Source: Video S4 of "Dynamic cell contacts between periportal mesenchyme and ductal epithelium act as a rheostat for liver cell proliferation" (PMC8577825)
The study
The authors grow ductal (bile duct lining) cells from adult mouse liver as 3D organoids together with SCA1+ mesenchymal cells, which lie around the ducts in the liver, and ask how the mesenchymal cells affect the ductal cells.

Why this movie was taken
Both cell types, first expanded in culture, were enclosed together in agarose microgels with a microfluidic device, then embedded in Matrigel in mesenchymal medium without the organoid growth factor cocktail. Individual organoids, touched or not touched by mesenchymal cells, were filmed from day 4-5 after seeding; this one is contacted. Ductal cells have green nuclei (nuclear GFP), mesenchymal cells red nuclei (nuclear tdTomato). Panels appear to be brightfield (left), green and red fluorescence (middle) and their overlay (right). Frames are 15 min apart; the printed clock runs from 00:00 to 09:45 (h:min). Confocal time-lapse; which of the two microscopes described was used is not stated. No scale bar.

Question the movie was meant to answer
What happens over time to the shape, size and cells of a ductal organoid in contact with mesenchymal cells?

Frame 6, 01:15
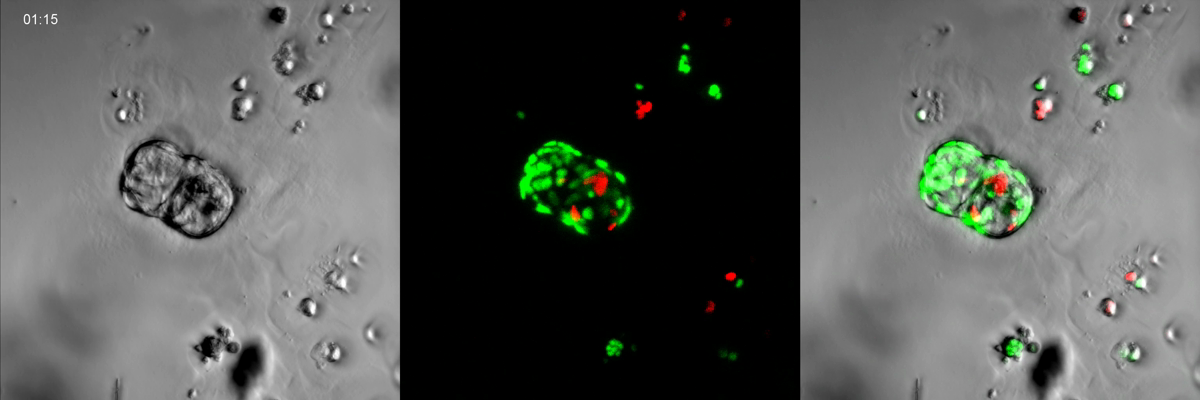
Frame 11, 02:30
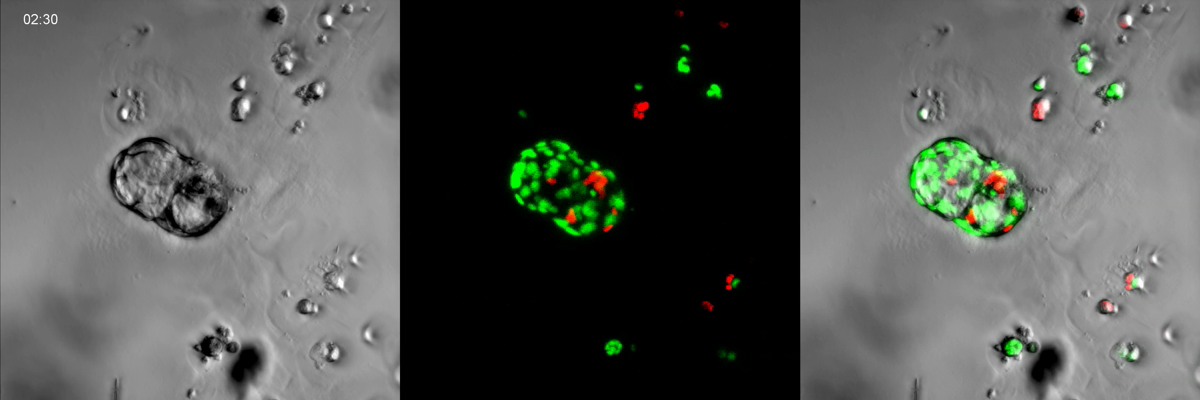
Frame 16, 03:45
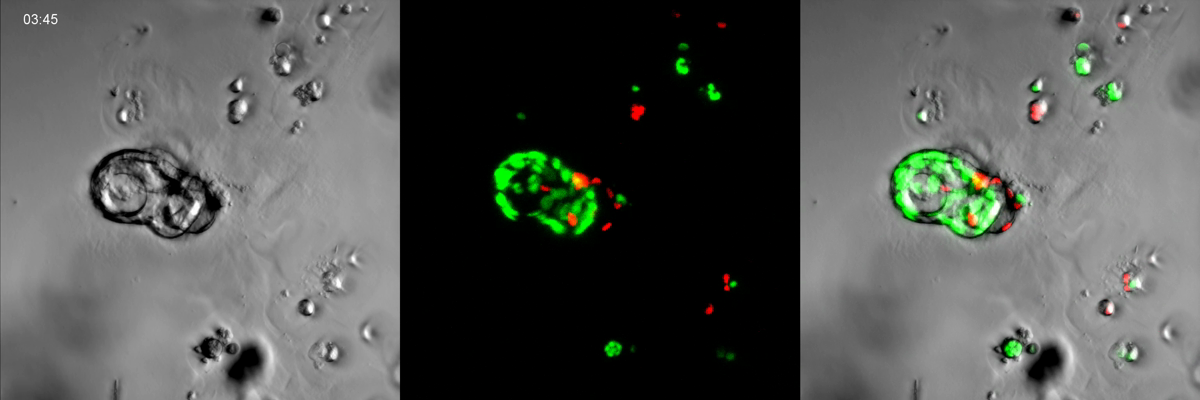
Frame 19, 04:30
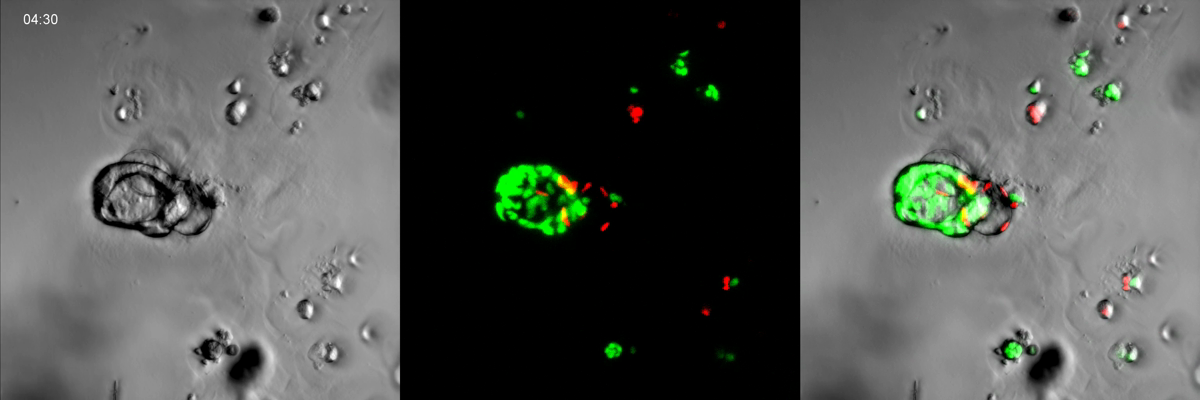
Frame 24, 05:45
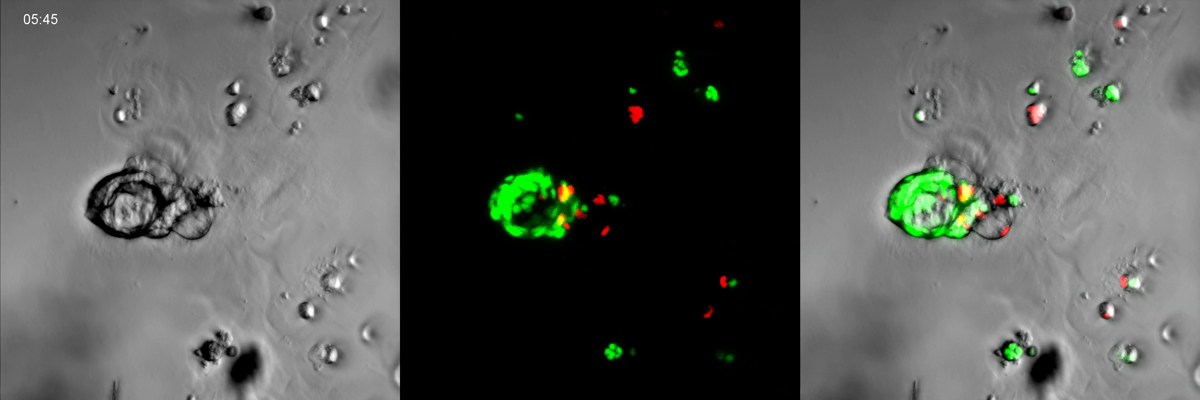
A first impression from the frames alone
Local detachment at the mesenchyme-bearing pole precedes the abrupt deflation of the whole organoid. Frames: from about 03:15 ductal GFP nuclei leave the second lobe's outer pole, while a few tdTomato nuclei and one GFP group stay almost fixed. The first lobe's outline is still full at 03:45. Between 03:45 and 04:00 both ends draw inward together. The order is local loss of adhesion first and global shrinkage second, by roughly 30-45 min. Knowledge: a sealed cyst loses volume within minutes if its barrier opens, whereas division or death acts more slowly. Inference: detachment where mesenchymal cells hold on may tear or weaken the wall, so the leak would follow a fight over adhesion rather than cause it. A slow leak that begins at this pole would give the same order.

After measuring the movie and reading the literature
Duct organoid peels off support cells while collapsing
In one filmed organoid the duct-cell wall came away from a few support cells at one end at most one frame (15 min) before the whole structure visibly shrank, and the only other contacted organoid filmed shrank first and came away about six hours later, so there is no good evidence that peeling causes the collapse.

First, what went against the claim. The stated lead of 30-45 min is not there, the only other contacted organoid shows the opposite order, and cause cannot be tested in these films: there is no lumen, junction or membrane marker, frames are 15 min apart, and nothing was ablated.

The peeling itself is real. In this two-lobed duct organoid, ductal nuclei withdraw from the outer pole of lobe 2. Two mesenchymal nuclei and one GFP+ object stay almost in place, and an empty outline remains in the gel. Measured against earlier scatter, separation is clear by 03:30 at one of two mesenchymal nuclei and by 03:45 at both. Pseudo-volume is already 5-6% down at 03:30 and about 20% down at 03:45, and by then a vacated crescent lies above lobe 1. Only the far pole is still full. Local peeling thus leads general shrinkage by one frame at most.

Three further observations bear on cause. Lobe 2 narrows while lobe 1 widens at 03:15-03:30, so fluid may pass between lobes, by inference. The body had been shifting away from this pole for over two hours. And the roof of lobe 1 also peels, with no red nucleus within 15 px beforehand in projection.

In Video S2 the contacted organoid loses two thirds of its outline area in one interval with its mesenchymal cell still at the wall in brightfield; a clear pocket opens about six hours later. Nuclear distances there are too scattered before collapse to prove attachment. The single non-contacted organoid of Video S3 grows, with no one-step fall above 2%.

I favour loss of lumen fluid with peeling as a part of it (about 50%). Against this, the gap is never later than shrinkage in the main movie, lobe 1 expands meanwhile, and the lower anchor rebounds about 2 px. Gel on the right, however, moves inward without recoil. Cell death is a further rival: the paper finds more cleaved caspase-3 in contacted organoids (Fig. 6G-H).

The paper reports the collapse, plots area change and speculates about mechanical force; I found no order of detachment. Sudden rupture-like collapse without mesenchyme is described in PMC7903752. What is left as new is descriptive: in 2 of 2 contacted organoids the ductal wall withdraws while mesenchymal cells stay on the old boundary.

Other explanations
(A) Mesenchymal anchoring tears the wall and starts the leak (first reader), about 12%. FOR: gap first at this pole, anchors and one GFP+ object stay, lower anchor rebounds about 2 px. AGAINST: S2 order (1 of 1 other contacted); peeling also at the roof of lobe 1; gel features right of the organoid move toward it, about 2 px by 03:15 and 4.5 px by 04:15, without recoil.
(B) Slow leak starting in lobe 2 before peeling, about 15%. FOR: pseudo-volume drifts down 2-3% from 02:15 to 03:15 at threshold 30. AGAINST: within segmentation error; lobe 1 is not shrinking.
(C) Active migration or contraction of the ductal body away from the pole, about 12%. FOR: shift over more than 2 h before. AGAINST: pseudo-volume falls 43% in 45 min, so shift alone is not enough.
(D) Ductal cell death opens the wall, about 8%. FOR: the paper finds more cleaved caspase-3 in contacted organoids at higher mesenchyme ratio (Fig. 6G-H). AGAINST: that is a fixed day 7 assay in 2D-Matrigel co-culture; no death marker here.
(E) Projection, rotation or focus artefact, about 3%. AGAINST: the empty outline persists in brightfield.

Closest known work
Nearest opened: PMC7903752 (passages read): pancreas and cholangiocarcinoma organoids without mesenchyme inflate and then suddenly collapse, modelled as rupture and outflow. Same abrupt deflation; differs in tissue, in having no mesenchyme, and in the passages read giving no site or order of wall detachment.
PMC8577825 (source, passages read): same collapse on contact and speculation about mechanical force; no order found.
PMC10251150 (passages read): protocol for this co-culture; collapse or no growth expected at high mesenchyme ratio.
PMC10805323 (passages read): contractile fibroblasts fold mammary organoids; branching, not collapse.
PMC12350178 (keyword passages): nothing relevant returned.
PMC6514079 (abstract in search only): gut organoids migrate and rotate in Matrigel.
Left as new: only the description that the ductal wall withdraws while mesenchymal cells stay on the old boundary (2 of 2 contacted organoids).

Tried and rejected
Needed tests that cannot be run: lumen tracer or junction marker for the leak, 1-2 min frames for order, ablation or mesenchyme-free two-lobed controls for cause.
Rejected measurements: radial profiles from a fixed centre mixed shrinkage with translation; automatic neck splitting failed from frame 16, and from frame 14 at threshold 90, so only totals and maximum widths are used; the threshold 50 main component fragmented in frames 2-3; convex area was noisy on S4 after frame 17 and on the S2 non-contacted organoid, which wandered and fell late, so it is not used as a control; S2 outline area merged with a neighbour at frames 40-41 and from 43 except 45. My first draft dated the gap from the lower anchor (5.8 px at 03:30); the recheck shows that value lies inside earlier scatter.

